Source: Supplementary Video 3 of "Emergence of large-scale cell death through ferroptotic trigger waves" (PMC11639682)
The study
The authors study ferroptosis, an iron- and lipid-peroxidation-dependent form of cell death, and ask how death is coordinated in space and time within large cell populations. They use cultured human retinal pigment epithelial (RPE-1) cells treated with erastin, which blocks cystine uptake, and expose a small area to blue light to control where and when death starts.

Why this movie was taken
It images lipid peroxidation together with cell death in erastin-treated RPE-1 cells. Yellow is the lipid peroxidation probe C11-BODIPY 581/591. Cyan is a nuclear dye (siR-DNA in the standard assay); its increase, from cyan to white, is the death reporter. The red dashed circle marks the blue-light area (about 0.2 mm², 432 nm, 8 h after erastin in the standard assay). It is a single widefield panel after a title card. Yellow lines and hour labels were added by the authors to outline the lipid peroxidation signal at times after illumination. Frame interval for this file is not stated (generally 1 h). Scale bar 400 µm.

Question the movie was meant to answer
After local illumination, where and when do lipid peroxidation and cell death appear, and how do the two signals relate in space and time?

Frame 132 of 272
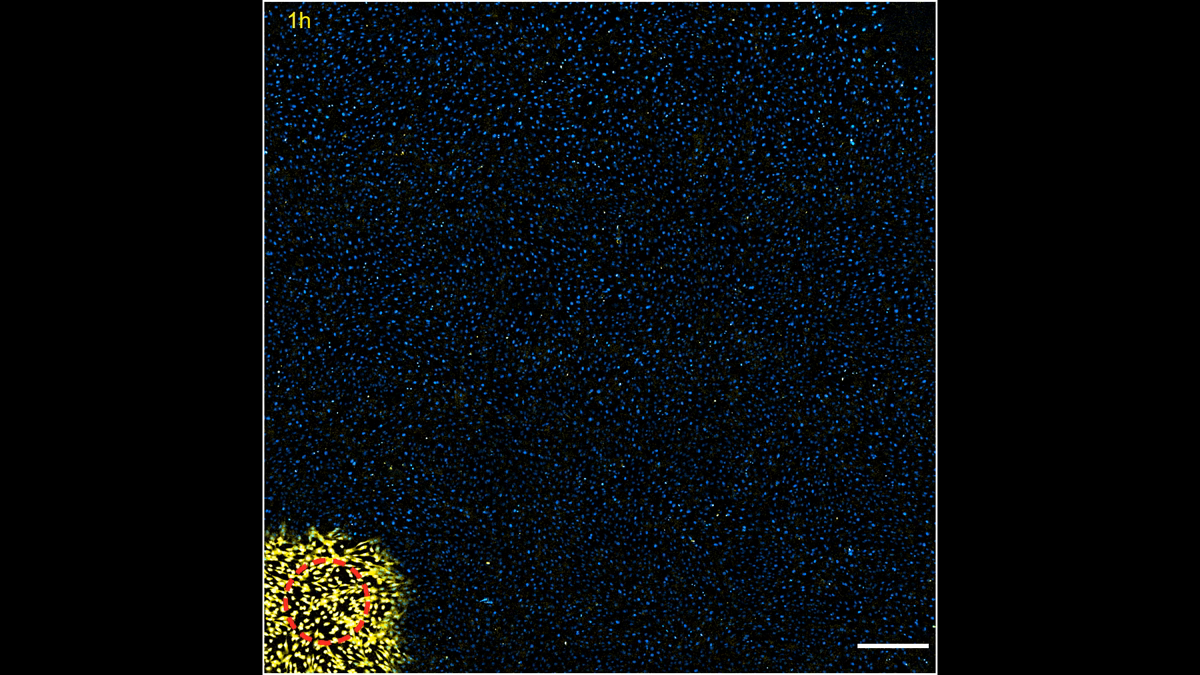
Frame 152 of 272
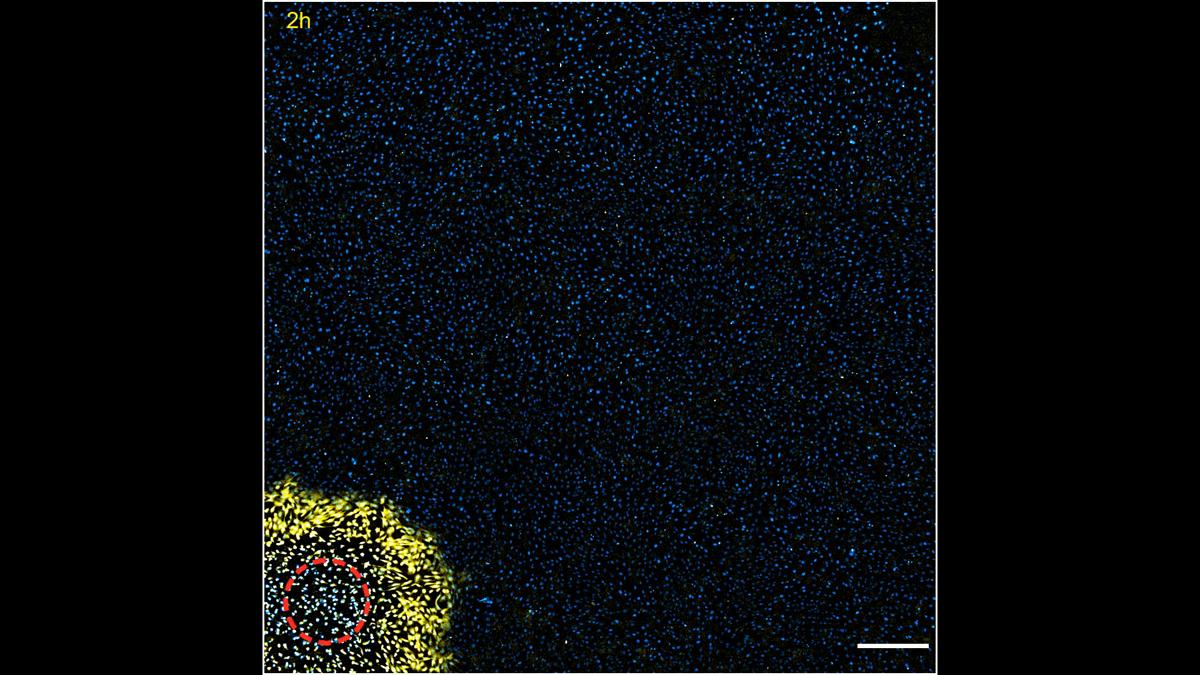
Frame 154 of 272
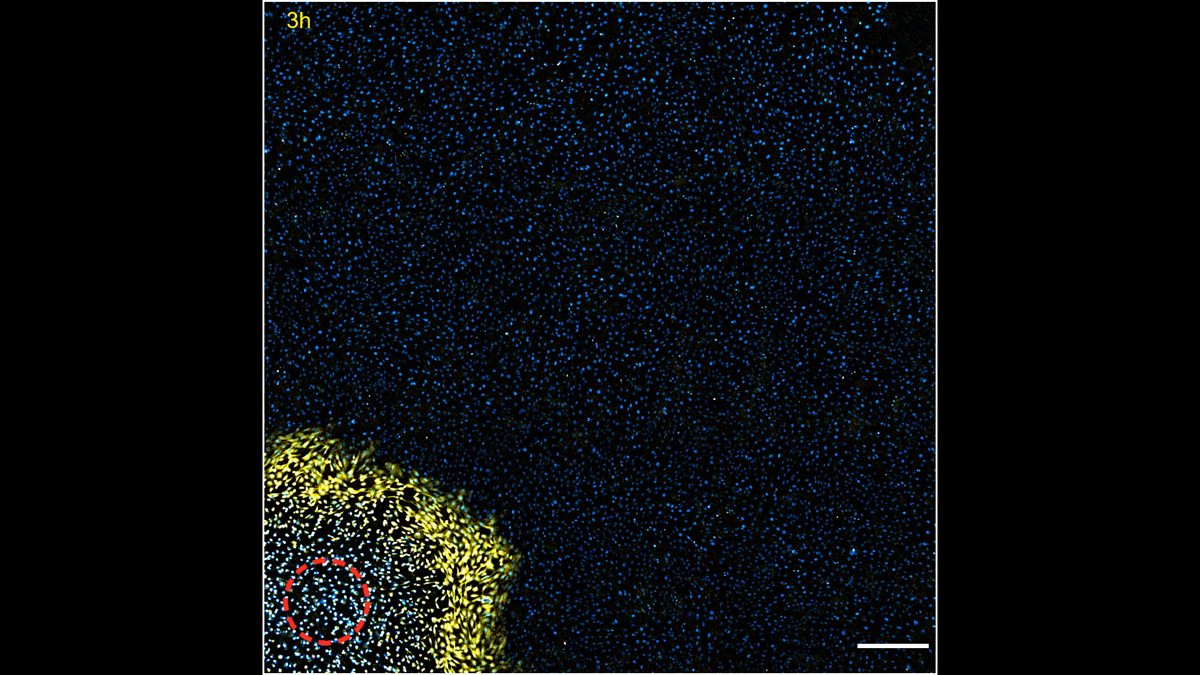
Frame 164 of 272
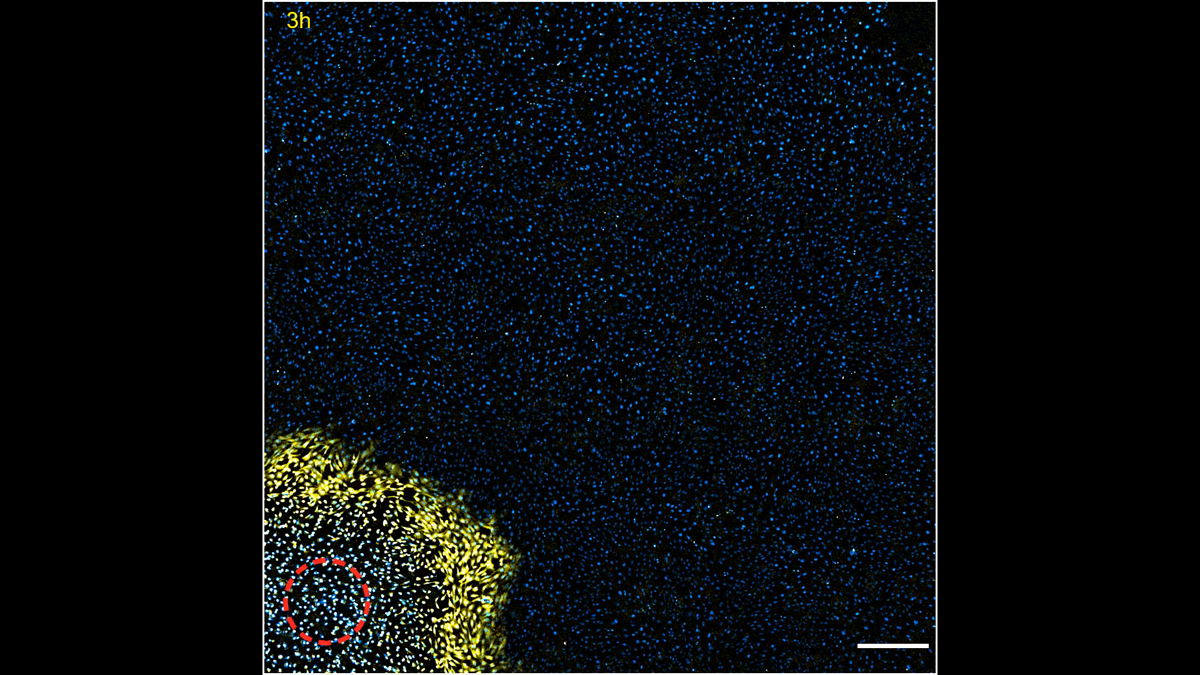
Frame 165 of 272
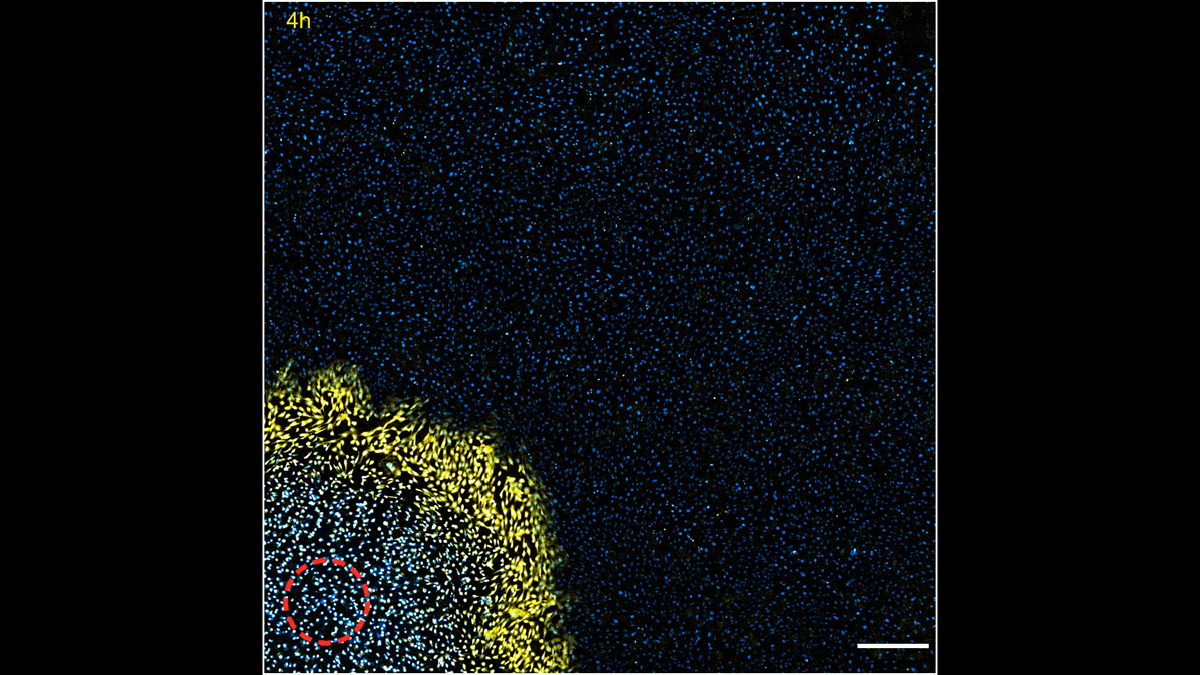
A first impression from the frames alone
The front speeds up while it is small and curved, then settles: is this a curvature effect or progressive sensitisation by erastin?. The front gains about 4 µm/min from 1 to 3 h, when its radius is about 0.4-0.9 mm. It gains about 5-6.5 µm/min from 3 to 7 h and about 6-7.5 µm/min later, when it is much flatter. Trigger waves in excitable media are expected to travel slower when strongly convex, because each oxidised cell must ignite more resting cells, and to approach a planar speed as they grow. The same acceleration could come from cells moving closer to threshold as cystine starvation lengthens. Radius and erastin time rise together here, so this single wave cannot separate them. If curvature dominates, the speed-radius slope would give an effective coupling coefficient and a critical ignition radius. If sensitisation dominates, front speed becomes a live readout of antioxidant reserve.

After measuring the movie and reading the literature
Ferroptosis death wave speeds up as it spreads
In all five long-range waves measured (five of five movies), a wave of iron-dependent cell death described in print as moving at constant speed gets faster over hours; whether because the waiting cells become easier to ignite, because the start is slow, or because of front curvature was not tested by any experiment here.

No experiment in the paper varies erastin time or starting geometry, so the cause of what follows is untested.

What is seen is that the ferroptosis wave accelerates. The file holds eleven hourly images. The outer edge of the lipid peroxidation signal gains 4.1 and 4.4 um/min between 1 and 3 h, 5.6-6.2 from 3 to 7 h, and 6.5-7.0 later. Thresholds and directions agree, and cell density does not explain it. Whether the front settles is not resolved in this movie.

The trend recurs in the ROS movie and three death-only movies, so 5 of 5 long-range waves have a positive time slope. One of these (Video 6) is weak because overlay text contaminates early frames. Beyond 1.5 mm, acceleration remains clear in 3 of 5; the 5 mm wave is flat there.

The fits do not choose one cause. 1/R beats elapsed time in 3 of 5 movies, and three fitted curvature coefficients agree near 2000 um2/min; that favours curvature, or any early slow phase that saturates. Against curvature, the ROS wave keeps 4.6-4.8 um/min while its radius more than triples, then speeds up when already flat, and its coefficient is only 471. The authors' model uses a diffusivity of 178 um2/min, which would supply about 9% of the gain in the main movie. A coefficient of 2000 would also smooth away lobes that persist, assuming modest disorder. Run radially by me, the published equations show almost no curvature slowing, whereas a chosen ramp of erastin strength gives rising speed; my absolute speeds exceed the published ones, so only the shape counts.

I therefore prefer, at about 45%, a medium that becomes easier to ignite with time. The paper shows that stronger erastin lowers glutathione and raises speed, but by dose, and glutathione is already near its floor at 10 uM. A slow ignition phase (25%) is the strongest rival; curvature, dead-cell products and imaging light remain possible. Comparing convex and concave segments cannot settle it at hourly sampling, as my positive control showed.

The source calls the speed constant. Its Fig. 1e points nevertheless bend around the straight line and the line in Fig. 1i begins after the slow phase, so the effect is visible but undescribed in the passages I read. The nearest opened paper is the source itself; a later perspective repeats constant speed. Starting identical patches at different erastin times, with unimaged control wells, would decide.

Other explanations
Ignition transient near the illuminated patch, about 25%.
- For: the slow phase is at 1-3 h in the main movie; Video 2 plateaus; the 10 uM dose wave has one slow step. A saturating rise also mimics 1/R.
- Against: Videos 4 and 7 accelerate late; my model run starts fast, not slow.

Curvature (eikonal) slowing as main cause, about 13%.
- For: 1/R is the better two-parameter fit in 3 of 5 movies, and 3 of 5 fitted coefficients agree (main 1816 +/- 252, Video 2 2140 +/- 583, Video 7 1840 +/- 301 um2/min).
- Against: Video 4 gives 471 +/- 177 and Video 6 9104 +/- 1503. The paper's model D is 178 um2/min, which supplies only 9% of the main movie's gain (2-29% across movies). Fitted critical radii exceed the 235 um patch in 4 of 5 movies (253-882 um), though strong illumination could overcome this. A coefficient of 2000 smooths lobes from about 70 to 11-32 um in one hour, against 67-72 observed (two starting hours, modest disorder assumed). The published model shows 11.1 to 11.25 um/min, almost no curvature effect.

Build-up of products from dead cells, or cumulative imaging light, about 14% together.
- For: both grow with time; conditioned medium from ferroptotic cells kills.
- Against: death-only movies also accelerate, so C11-BODIPY excitation is not required. Otherwise untested.

Density or measurement artefact, about 3%.

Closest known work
Nearest opened: PMC11639682 (source). Same waves; speed depends on erastin dose, iron and NOX. It calls speed constant; left as new is the upward drift within single waves and its comparison with radius.
PMC13503882 (Cell Res 2026 perspective, opened by search terms): repeats 'nearly constant' about 5.5 um/min; passages returned do not discuss acceleration or curvature.
Not opened, abstracts only: PMC11237086 (robust trigger-wave speed in Xenopus extracts; different system) and PMC11111553 (invasion fronts before constant speed; general analogy).
Four searches found no report of accelerating ferroptotic waves; that is a limited search.

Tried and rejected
- Local speed against local curvature on hourly contours: slopes -0.02 to -0.05 um/min per mm^-1. A positive control gives -0.01 to -0.03 with no coupling and -0.035 to -0.05 with 2000 um2/min, so the overlap is too great to decide; the first reader's convex/concave test fails at hourly sampling.
- First eikonal simulation unstable at high coupling, discarded; a second returned nothing; one fit script crashed.
- First Video 2 thresholds contaminated by overlay text; a check values used from 3 h.
- Density as cause rejected.
- My earlier statement that the curvature coefficient varies widely is narrowed: 3 of 5 movies agree near 2000, two do not. I lowered the sensitisation probability from 60% to 45% because 1/R fits better in 3 of 5.
- Repeat movies are one wave each, with dye (lipid, ROS, death) confounded with movie.

